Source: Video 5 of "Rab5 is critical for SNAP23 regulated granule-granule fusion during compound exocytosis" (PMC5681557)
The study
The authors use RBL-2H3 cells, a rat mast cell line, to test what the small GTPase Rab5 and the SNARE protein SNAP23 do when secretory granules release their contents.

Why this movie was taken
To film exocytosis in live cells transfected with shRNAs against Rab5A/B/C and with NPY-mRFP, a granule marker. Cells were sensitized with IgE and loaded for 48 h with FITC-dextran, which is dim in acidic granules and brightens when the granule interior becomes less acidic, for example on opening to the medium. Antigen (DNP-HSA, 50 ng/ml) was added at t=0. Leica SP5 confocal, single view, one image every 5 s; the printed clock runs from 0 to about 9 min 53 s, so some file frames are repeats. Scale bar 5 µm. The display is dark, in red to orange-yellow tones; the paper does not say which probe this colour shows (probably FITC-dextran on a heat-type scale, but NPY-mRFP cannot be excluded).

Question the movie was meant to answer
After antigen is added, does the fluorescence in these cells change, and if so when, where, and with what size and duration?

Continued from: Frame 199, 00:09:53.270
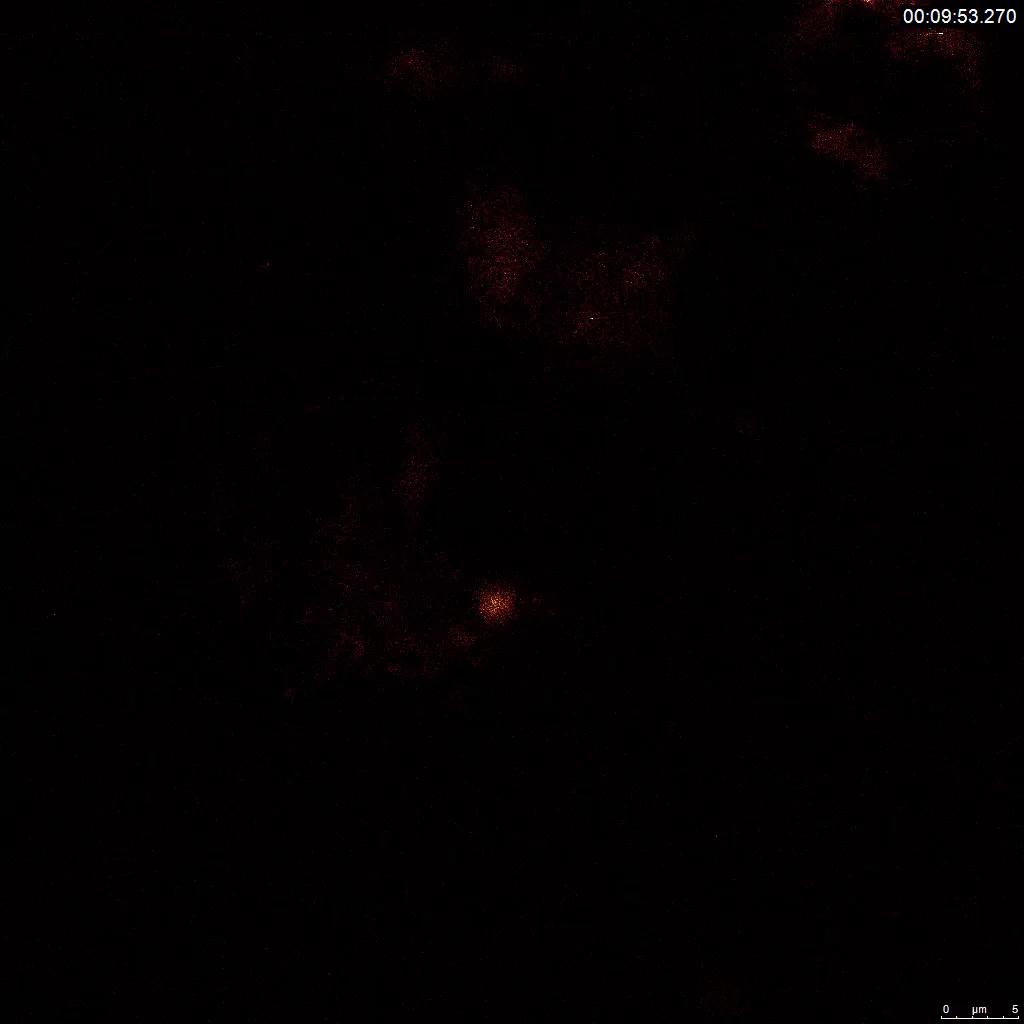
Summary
RBL-2H3 mast cells keep mediators in acidic granules. In mast cells generally, antigen crosslinks IgE-bound FcεRI, and Syk and calcium signals then drive SNARE-mediated granule fusion. If the signal is FITC-dextran, an opening granule should brighten abruptly, then fade as dextran leaves. Over nearly ten minutes after antigen, no granule in these Rab5-knockdown cells clearly did so.

The cells were not inert. The middle cell began stretched, with a thin process ending in a small body. Between 0:30 and 0:35 that tip jumped roughly 6 µm inward, and by 1:20 it had travelled about 25 µm, fast and then slower, while the cell advanced several micrometres: probably recoil after a distal adhesion let go. The front slipped back from about four to five minutes, and later the process lengthened again. The lower cell kept its own process extended at first and reshaped slowly from about six minutes. The focal plane drifted from the start until 2:40, reversed within about 10 seconds and then kept shifting, changing signal in opposite directions in separate structures.

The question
Partly answered. Fluorescence changed, but not as an opening granule should. The isolated body near the lower edge sharpened from about 2 to 0.7 µm as its peak rose some seventeenfold by 2:00, while its summed signal only doubled; it blurred again after 2:40. Focus explains this best. The lower cell's 2–3 µm marginal body, present from time zero, faded until about 2:20, returned at 2:45, rose until about five minutes, held to about six, then lost roughly 30% by 9:53, with no flash or cloud. At about 3:40, when the isolated body was again as blurred as at the start, the marginal body was about 1.6 times its starting signal, so focus may not explain the whole gain. In a control-plasmid cell of the same study, compartments brightened severalfold within one image between about 2:45 and 5:10. No comparable event occurred here in this plane. This supports reduced exocytosis, and work from the group behind FITC-dextran imaging reports that silencing Rab5 abolishes compound exocytosis [PMC6442490]. Few cells, dimmer loading than in the control and shifting focus mean this movie alone cannot show that Rab5 loss caused the silence, or exclude brief or small single-granule events.

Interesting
1. The middle cell retracts a process and advances, then reverses, without detectable release. FcεRI signalling may still reach actin when exocytosis is weak. The movement is clear, but its link to antigen is uncertain: the tip was already creeping inward in the first 20 seconds. Film before antigen, with vehicle, and with Syk or myosin inhibitors, alongside control shRNA.

2. The lower cell holds a compartment of about 2.5 µm that brightens over minutes and then slowly fades. It could be a weakly acidic endolysosome, a granule cluster or a compartment with a narrow pore. Its persistence is convincing; its identity and the cause of its rise and fall are not. A bright compartment in the control movie also persists and fades late, so this need not depend on Rab5. Separate FITC and NPY-mRFP channels, z-stacks, an ammonium chloride pulse and membrane-impermeant dye would test acidity and closure.

3. The small body at the tip of the middle cell's process rides inward, then outward faster than the cell. It may be a granule in a process that retracts and regrows. A faint strand joins it to the cell, so the link is likely; what the body contains and what extends the process are not shown. Membrane and actin or microtubule labels in z-stacks would test this.

